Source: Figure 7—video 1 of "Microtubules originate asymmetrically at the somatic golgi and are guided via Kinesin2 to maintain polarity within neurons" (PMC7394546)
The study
The authors use dendritic arborisation (da) sensory neurons of Drosophila third-instar larvae to ask where microtubules start and how their growth and polarity are controlled in the cell body, axon and dendrites.

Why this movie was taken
It is the control for knockdown movies. A class I da neuron expresses EB1-GFP (grey), which binds growing microtubule ends and appears as moving spots, or comets, usually marking plus ends. It also expresses γ-tubulin-37C RNAi, used as the control RNAi. Larvae were dissected and imaged live by widefield epifluorescence in one focal plane, every 5 s; the printed clock (min:s) runs from 00:00 to 04:55. Left: EB1-GFP alone. Right: the same images with manually tracked comets; the filled circle is the comet's latest position and the line its path. Track colours do not indicate comet type. A marks the axon, D the dendrites. Scale bar 10 µm. Many file frames are repeats (about 60 are distinct).

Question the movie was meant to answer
Where do comets in the cell body travel, what paths do they take, and what happens to those that reach the base of the axon or a dendrite?

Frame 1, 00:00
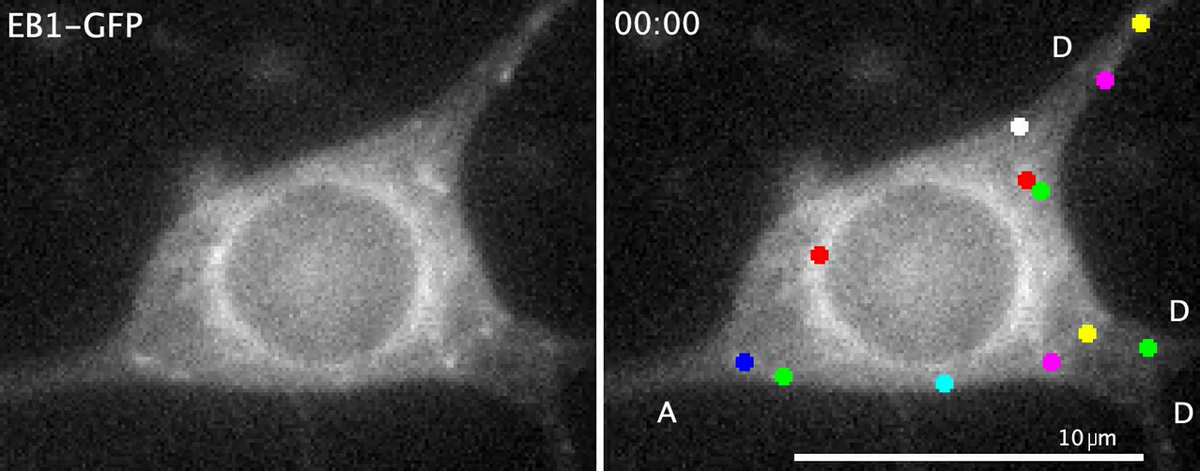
This class I da neuron keeps its growing microtubules in a cell body that feeds two kinds of process: one axon and several dendrites, three of them labelled here. EB1-GFP binds the GTP-rich cap at growing microtubule ends, so each comet reports polymerisation, and its direction will show which way that microtubule points. In mature fly da neurons, axonal microtubules are known to be mostly plus-end-out and dendritic ones mostly minus-end-out. A microtubule growing from the cell body into the axon would therefore fit the local array, whereas one growing into a dendrite would oppose it. The movie asks how soma microtubules are routed and what happens at these entrances. γ-tubulin-37C is mainly a maternal isoform, so its RNAi should leave neuronal nucleation largely intact.

The neuron is already polymerising microtubules at several sites. Twelve comets are marked: beside the nucleus, along the cell cortex, near the axon base, and in or near the dendrite bases. Much EB1-GFP is unbound and fills the cytoplasm, brightest around the roughly 6 µm nucleus, where the blur of widefield imaging may hide comets. With no paths drawn yet, neither the comets' directions nor their origins can be read, including whether those in dendrites are entering or leaving the cell body.

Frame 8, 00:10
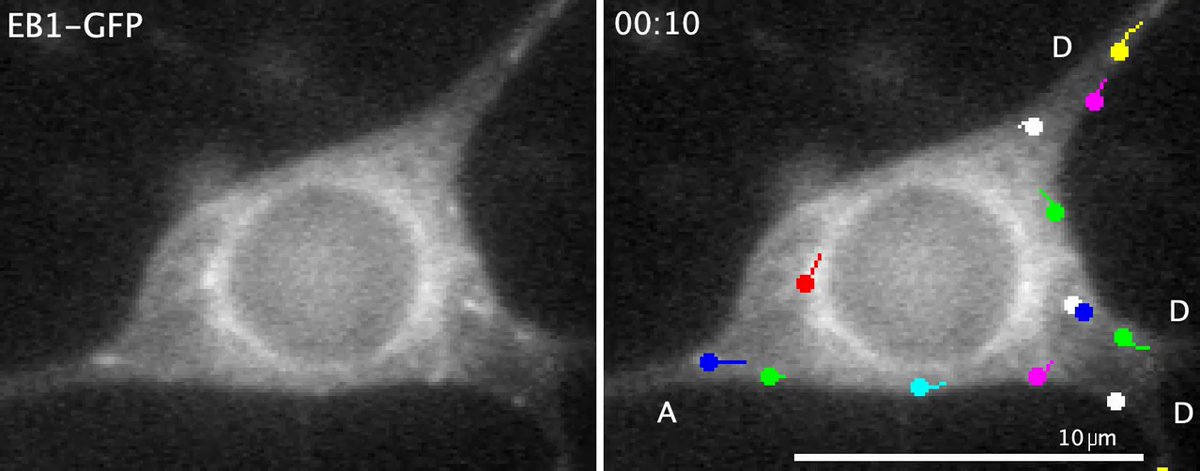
The paths now show that this neuron's microtubules grow in opposite senses at its two kinds of process. Beside the axon, one bright comet runs straight from the cell body to the axon mouth, covering about 1 µm in 10 s (0.1 µm/s), so its plus end leads outward. In the upper dendrite two comets come toward the soma, and another does so at the base of a lower dendrite, as expected for minus-end-out microtubules. Comets in dendrites are thus not necessarily soma products; these were arriving.

Within the soma, growth follows the nuclear edge and the cortex: one comet beside the nucleus and another along the lower cortex both head toward the axon side, while one leaves the upper dendrite base along the membrane. One short track edges toward that dendrite, too briefly to show entry.

Two comets near dendrite bases are lost and others newly marked, probably through growth stopping or starting, though movement through the single focal plane would look the same.

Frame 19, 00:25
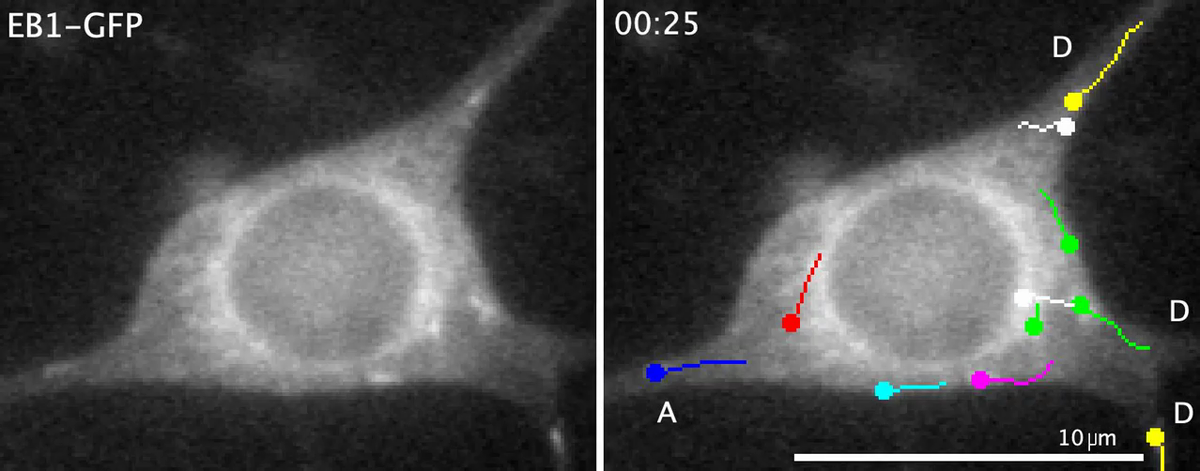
The neuron now extends a soma microtubule into its axon: the comet at the axon mouth continues outward for another 1.6 µm at about 0.1 µm/s, joining an axonal array expected to have the same polarity. Dendrite bases have admitted none so far. Two comets heading briefly toward the lower dendrites are lost by 00:20, and the one near the upper dendrite has crossed its mouth rather than climbed it. Catastrophe on meeting opposing microtubules could explain those losses, but one inward-growing dendritic comet and a short-lived one near the axon disappear too, so this is not yet evidence of a gate.

Other dendritic microtubules keep growing toward the soma, and one from the middle dendrite reaches its edge. Inside, a comet bends on meeting the lower cortex and follows it axonward, probably guided by the membrane or existing microtubules. Another grows from near the middle dendrite base to the nuclear edge, where a new comet has also appeared.

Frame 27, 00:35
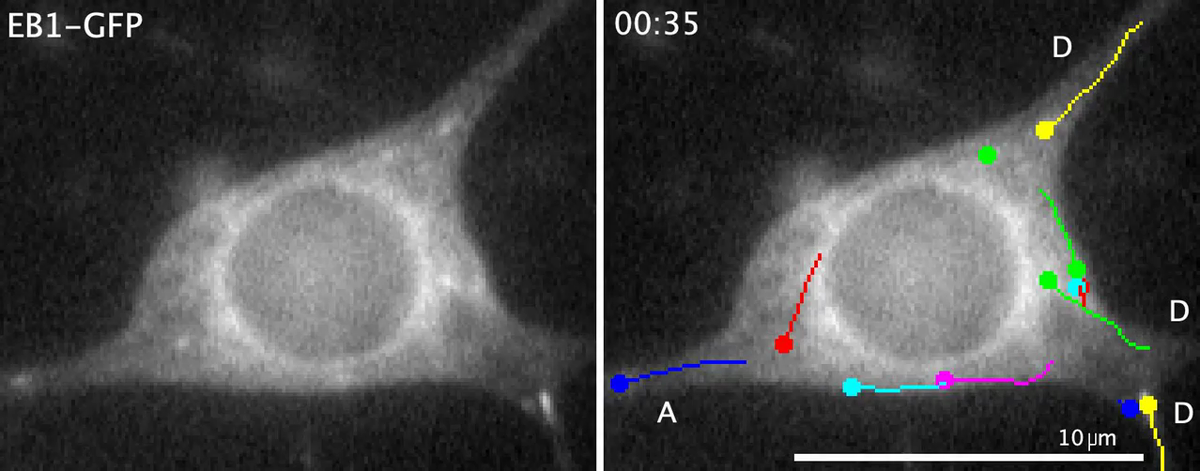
The dendrites are now delivering growing microtubules into the cell body while the axon carries one away, so growth at both entrances still matches the local polarity. A plus end that came down the middle dendrite extends about 1.2 µm further into the soma, toward the nucleus. The upper dendrite's comet reaches the soma junction and the lower dendrite's reaches its base, whereas the axonal comet advances another 1.1 µm outward.

At the lower dendrite base, a comet first marked at 00:30 moves about 0.3 µm toward the entrance, right beside the incoming one. This is a candidate test of whether a soma microtubule can enter against the resident array, but it has not yet entered. The comet that crossed the upper dendrite's mouth is lost without climbing it.

Along the lower cortex, two comets still grow axonward in file, probably guided by a shared track. By the middle dendrite, cortical growth runs both ways, so the membrane does not set one direction. Two comets near the nucleus also vanish, so loss is not confined to entrances.

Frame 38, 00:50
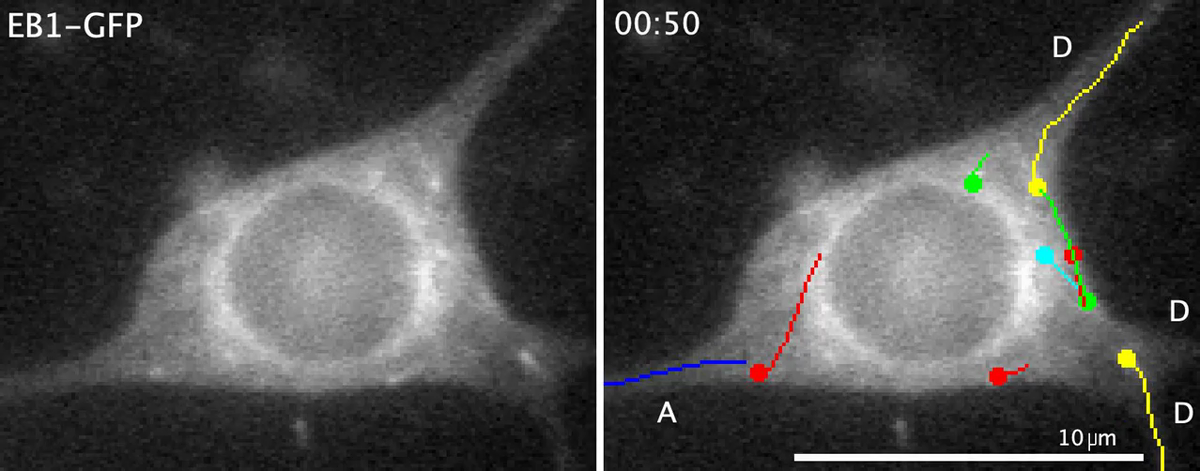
The neuron's dendrites are still feeding growing microtubules into the cell body, and its axon still carries one out. The upper dendrite's comet crosses the junction and grows about 1.7 µm down the side of the soma, onto the route an earlier comet took toward the middle dendrite. The lower dendrite's bright comet enters too, at about 0.1 µm/s. The axonal comet leaves the field by 00:45, so axon entry succeeded, but its later fate is unseen.

The candidate for entering the lower dendrite fails: it edges toward the entrance until 00:40, then is lost. Catastrophe against the opposing array would fit, but two comets on the open lower cortex vanish at the same time, far from any dendrite.

Along the cortex by the middle dendrite, two comets pass in opposite directions on nearly one line, consistent with guidance along mixed-polarity microtubules. The one nearing that dendrite is the next test. Elsewhere, a comet beside the nucleus reaches the axon side, and a new one follows the earlier curved route to the lower cortex.

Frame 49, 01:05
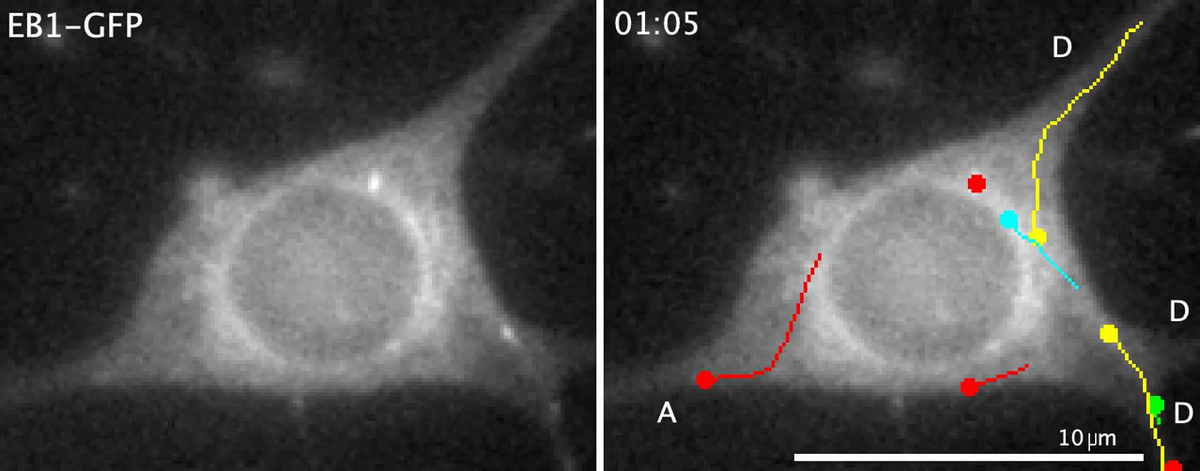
The neuron is sending a second soma microtubule toward its axon. The comet that ran down beside the nucleus has turned where it met the lower cortex and advanced about 1.5 µm to the axon mouth at 0.1 µm/s, so two growth routes now converge there. Another comet follows the lower cortex the same way.

The test at the middle dendrite ends in loss. The cortical comet creeps only about 0.4 µm in 10 s at the dendrite's base and is gone by 01:05, about 1 µm short of a plus end growing in from the lower dendrite. Slowing, then catastrophe, among opposing microtubules would fit, but its neighbour on the cortex and one near the nucleus also vanish. The incoming microtubule survives and grows on past the base, while a new comet in the lower dendrite moves somaward.

At the nuclear edge, one comet bends to follow the envelope. A bright comet appears where another was lost by 01:00, perhaps through rescue or renewed nucleation there.

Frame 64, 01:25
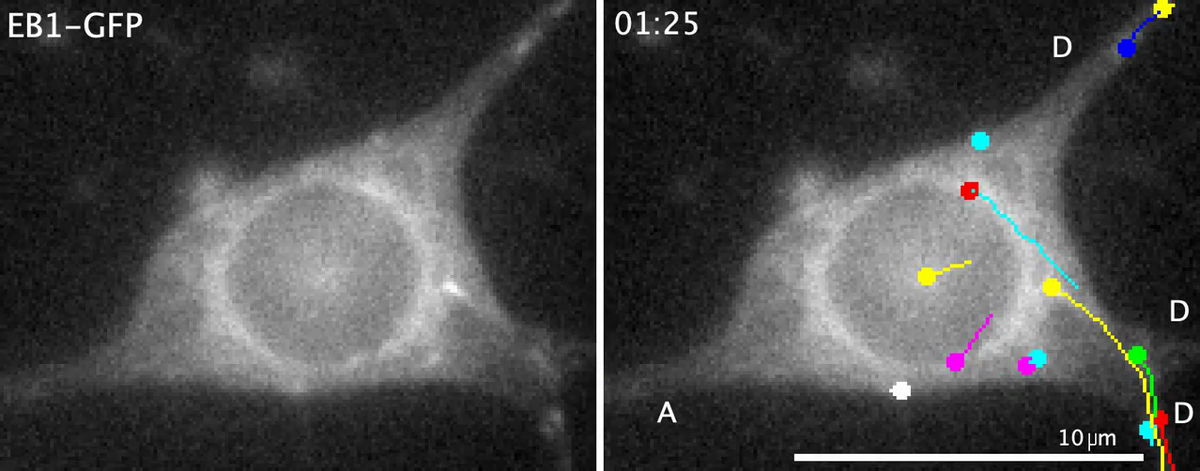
The neuron's soma and dendrites are now both supplying growing microtubules to the cell body. From the lower dendrite, a bright plus end travels another 2.1 µm past the base, at a steady 0.1 µm/s, to the nuclear edge, with two more growing in file behind it, probably along a shared bundle. The upper dendrite sends another somaward. Yet at least as many new comets first appear within the soma, over the nuclear area and along the cortex, so dendrites are not its only source. The upper dendrite's earlier arrival is lost inside the soma by 01:15, so entry does not guarantee continued growth.

The second axonal microtubule passes the mouth and advances 0.8 µm by 01:15 before its comet is lost. Entry again succeeds, though catastrophe and loss of focus cannot be told apart.

Two comets cross the nuclear area, presumably in cytoplasm above or below it. The bright spot at the upper nuclear edge moves only about 0.3 µm in 20 s, so it is weak evidence for the rescue or nucleation suggested earlier. Near the lower cortex, a new comet moves briefly toward the dendrite side, another possible entry test.

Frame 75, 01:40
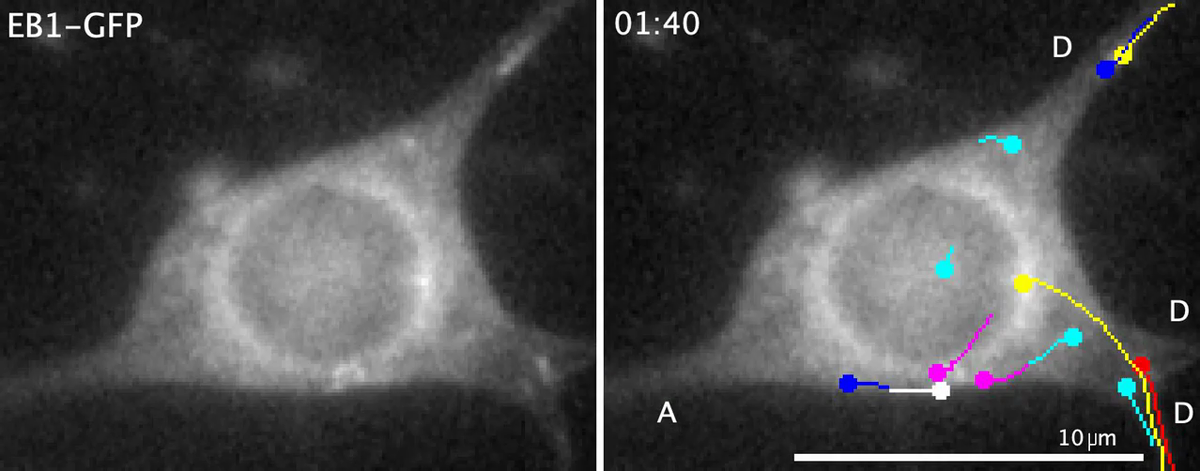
The cell body shows growth that may start locally, beside its lower cortex. At two sites there, neighbouring comets move apart in opposite directions, each covering about 1.1–1.3 µm at roughly 0.1 µm/s: one of each pair heads axonward, the other toward the dendrite side. The axonward partner of each pair was marked 5–10 s after the other, from almost the same place, so they were not seen to start together. Local nucleation, perhaps at a Golgi outpost or stack not labelled here, could launch such pairs; two ends of one microtubule, or chance starts on a shared bundle, would look alike.

Three comets are therefore potential entry tests. The closest to a dendrite approaches the middle one, and another edges 0.9 µm along the upper cortex toward the upper dendrite; none has entered.

Dendritic supply continues inward. In the lower dendrite one comet is lost by 01:35, while two advance, one of them diverging toward the lower cortex. The earlier arrival slows and stalls at the nuclear edge, perhaps blocked by the envelope. The static spot at the upper nuclear edge disappears.

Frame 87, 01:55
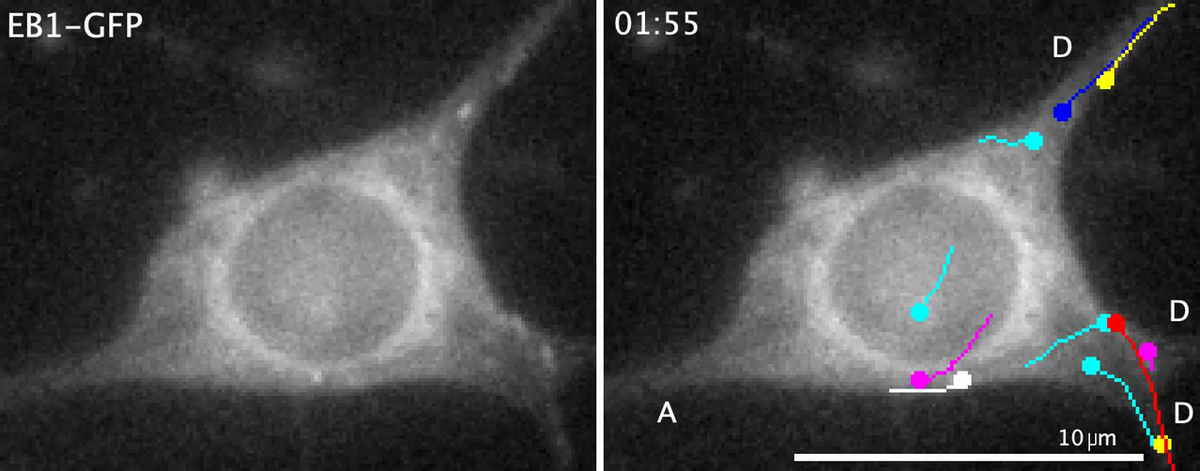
The soma's strongest test of dendrite entry has become a head-on meeting. The plus end heading for the middle dendrite slows from about 0.4 µm per 5 s to about 0.2 µm as it reaches the base. There it comes within roughly 0.3 µm of one arriving from the lower dendrite at about 0.1 µm/s. Kinesin-2 is known from other da-neuron work to steer plus ends along resident microtubules, but neither turning nor catastrophe is visible yet.

A second meeting is building: the upper-cortex comet edges 0.6 µm toward the upper dendrite while an incoming one advances 1.7 µm to its base. Another dendritic plus end bends into the soma, and a new one near the lower base moves inward.

On the lower cortex, opposing comets pass within the limits of resolution and the dendrite-directed one persists, so close encounters need not end growth. Both axonward members of the earlier pairs are lost before the axon, so loss is not specific to dendrite-bound growth. The plus end stalled at the nuclear edge is gone by 01:45.

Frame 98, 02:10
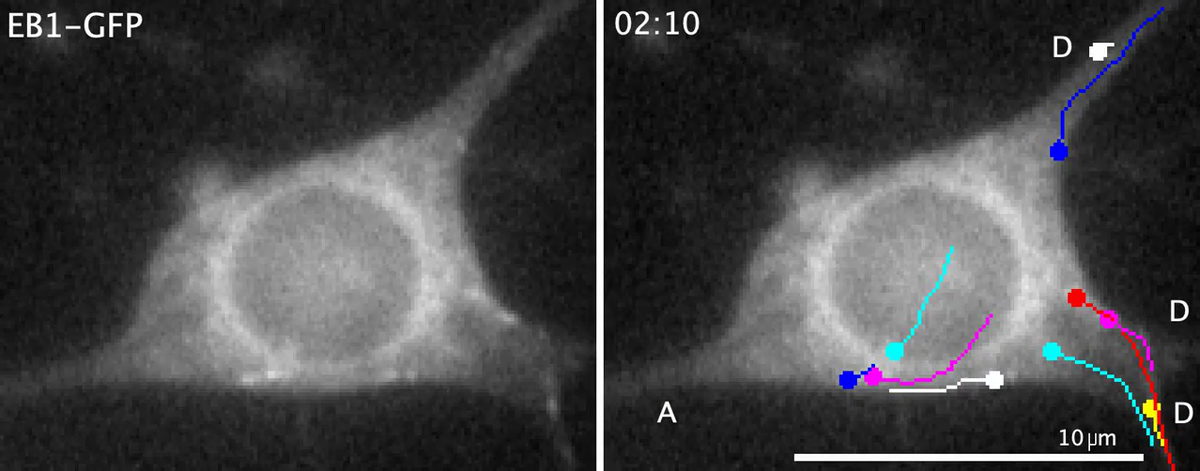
The neuron's two soma tests both end at the dendrite bases: the comet at the middle dendrite is gone by 02:00, and the upper-cortex comet, 0.3 µm further on and roughly 0.7 µm from an incoming plus end, by 02:05. Neither entered or visibly turned. Catastrophe among opposing microtubules fits, but the first came so close to the incoming tip that a turn back alongside it, as kinesin-2 steering would produce, could not be resolved; focus loss also remains possible.

The incoming plus ends survive both meetings. One grows another 1.3 µm past the middle dendrite base, with a second following its path. The upper one bends down the soma edge but slows from about 0.5 to 0.2 µm per 5 s. This makes the losses look more selective, but another incoming upper-dendrite comet also disappears by 02:05.

Three microtubules meanwhile converge on the axon side: one along the lower cortex at about 0.1 µm/s, one across the nuclear area, and one first marked at 02:00. The persistent dendrite-directed comet on the lower cortex is the remaining entry test.

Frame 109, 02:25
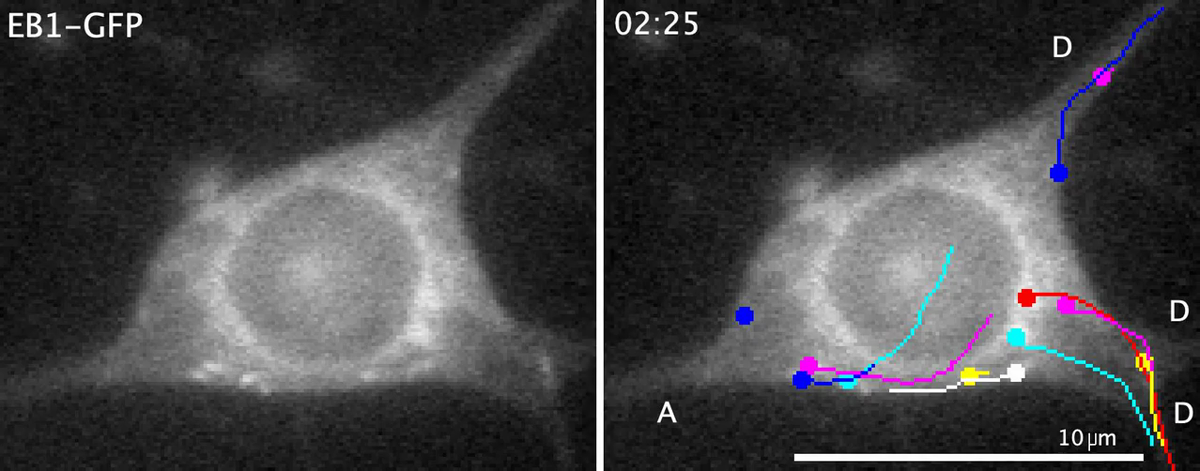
The neuron's lower cortex is gathering soma microtubules into one axon-directed stream. The comet that crossed the nuclear area bends where it meets the cortex and falls in behind two others, all covering about 1.3–1.9 µm at roughly 0.1 µm/s. Separate starting points feeding one path suggest guidance by the membrane or a shared bundle; none has yet entered the axon. A new comet on the axon-side membrane also edges axonward.

The remaining entry test creeps dendrite-ward at only about half that speed and is still several micrometres from the dendrite base. A new comet appears about 0.6 µm behind it and moves axonward, too late for the two to share a birth.

Dendritic supply continues: two plus ends reach the nuclear edge, with another following, and one more climbs the lower dendrite somaward. The slowed plus end from the upper dendrite recovers, from about 0.1 to 0.4 µm per 5 s, so slowing alone does not foretell catastrophe, which weakens that reading of the earlier losses at dendrite bases.

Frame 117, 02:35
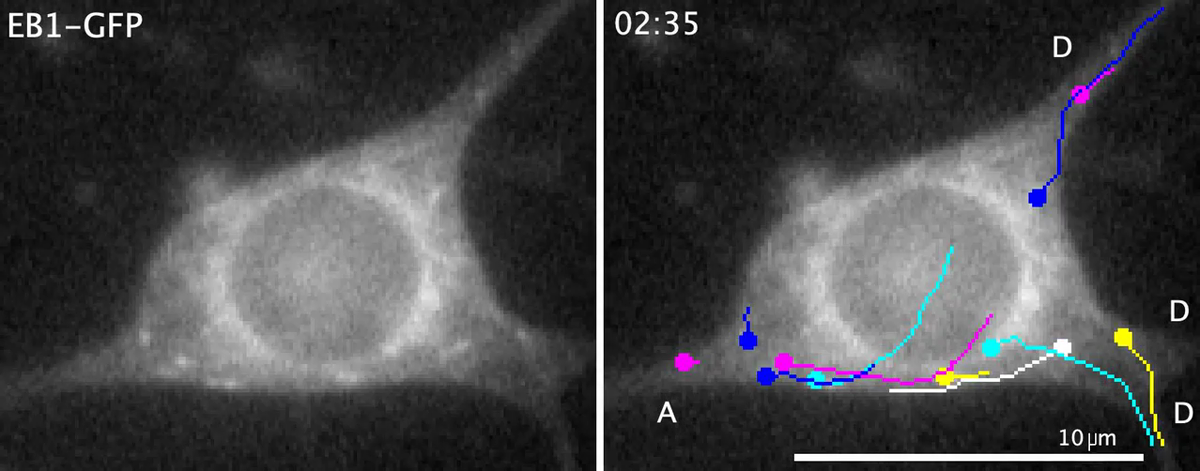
The neuron's remaining dendrite-entry test has picked up speed. Its plus end leaves the lower cortex and grows about 1.5 µm toward the lower dendrites in 10 s (0.15 µm/s), so the earlier creeping was not the start of catastrophe. It has joined the path on which an incoming microtubule arrived, and passed that one's plus end without either being lost. It may therefore be growing along dendrite-derived microtubules, against their polarity. A plus end now entering from the lower dendrite lies about 1.8 µm ahead, so the real test at the base is still to come.

The incoming plus end it passed turns beneath the nucleus and heads axonward. Two others are lost by 02:30 at or near the nuclear edge, again showing that dendritic arrivals are not protected.

The axonward stream advances another 0.7–1.0 µm, and growth along the axon-side membrane converges on the same exit. A new comet at the axon mouth moves about 0.4 µm outward, but it first appears there, so it is not evidence that the stream has entered.

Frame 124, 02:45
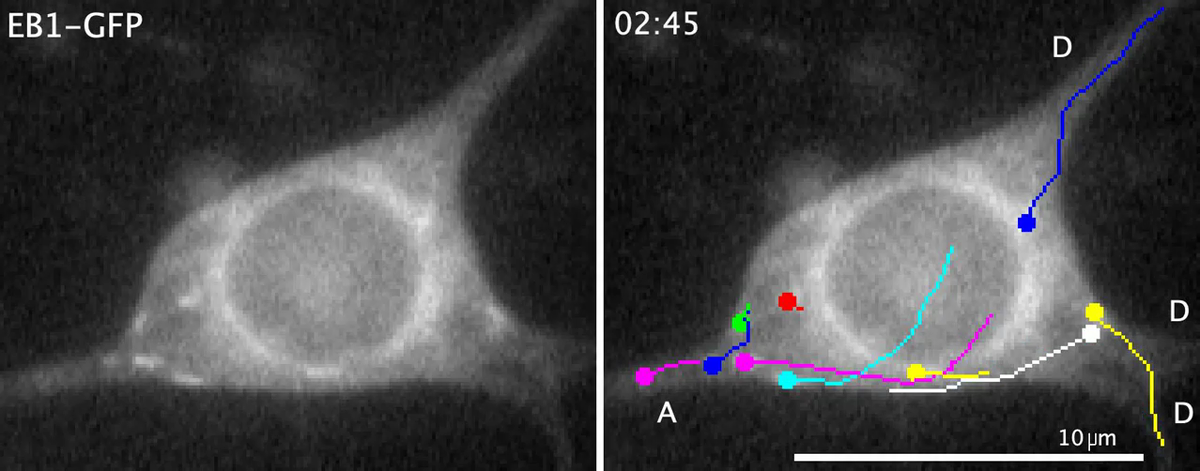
The neuron is now routing growing microtubules into its axon from the axon-side membrane as well as the lower cortex. The plus end on that membrane follows the edge down, bends and covers about 1.3 µm into the axon mouth, while the comet already there grows 1.2 µm outward. Two of the cortical stream advance behind it, but its leader is lost by 02:45 about 1.5 µm short of the mouth, so growth in the favoured direction is not protected.

A second comet appears at 02:40 almost where the membrane one began and follows its route for about 0.5 µm. A local nucleation site, or repeated regrowth on one bundle, would explain this. Another new comet beside the nucleus also heads axonward.

At the dendrite side, the test plus end meets the incoming one near the middle dendrite base, about 0.6 µm apart. The test speeds from 0.2 to 0.7 µm per 5 s, while the incoming one slows from about 0.7 to 0.4; both survive, so entry remains undecided.

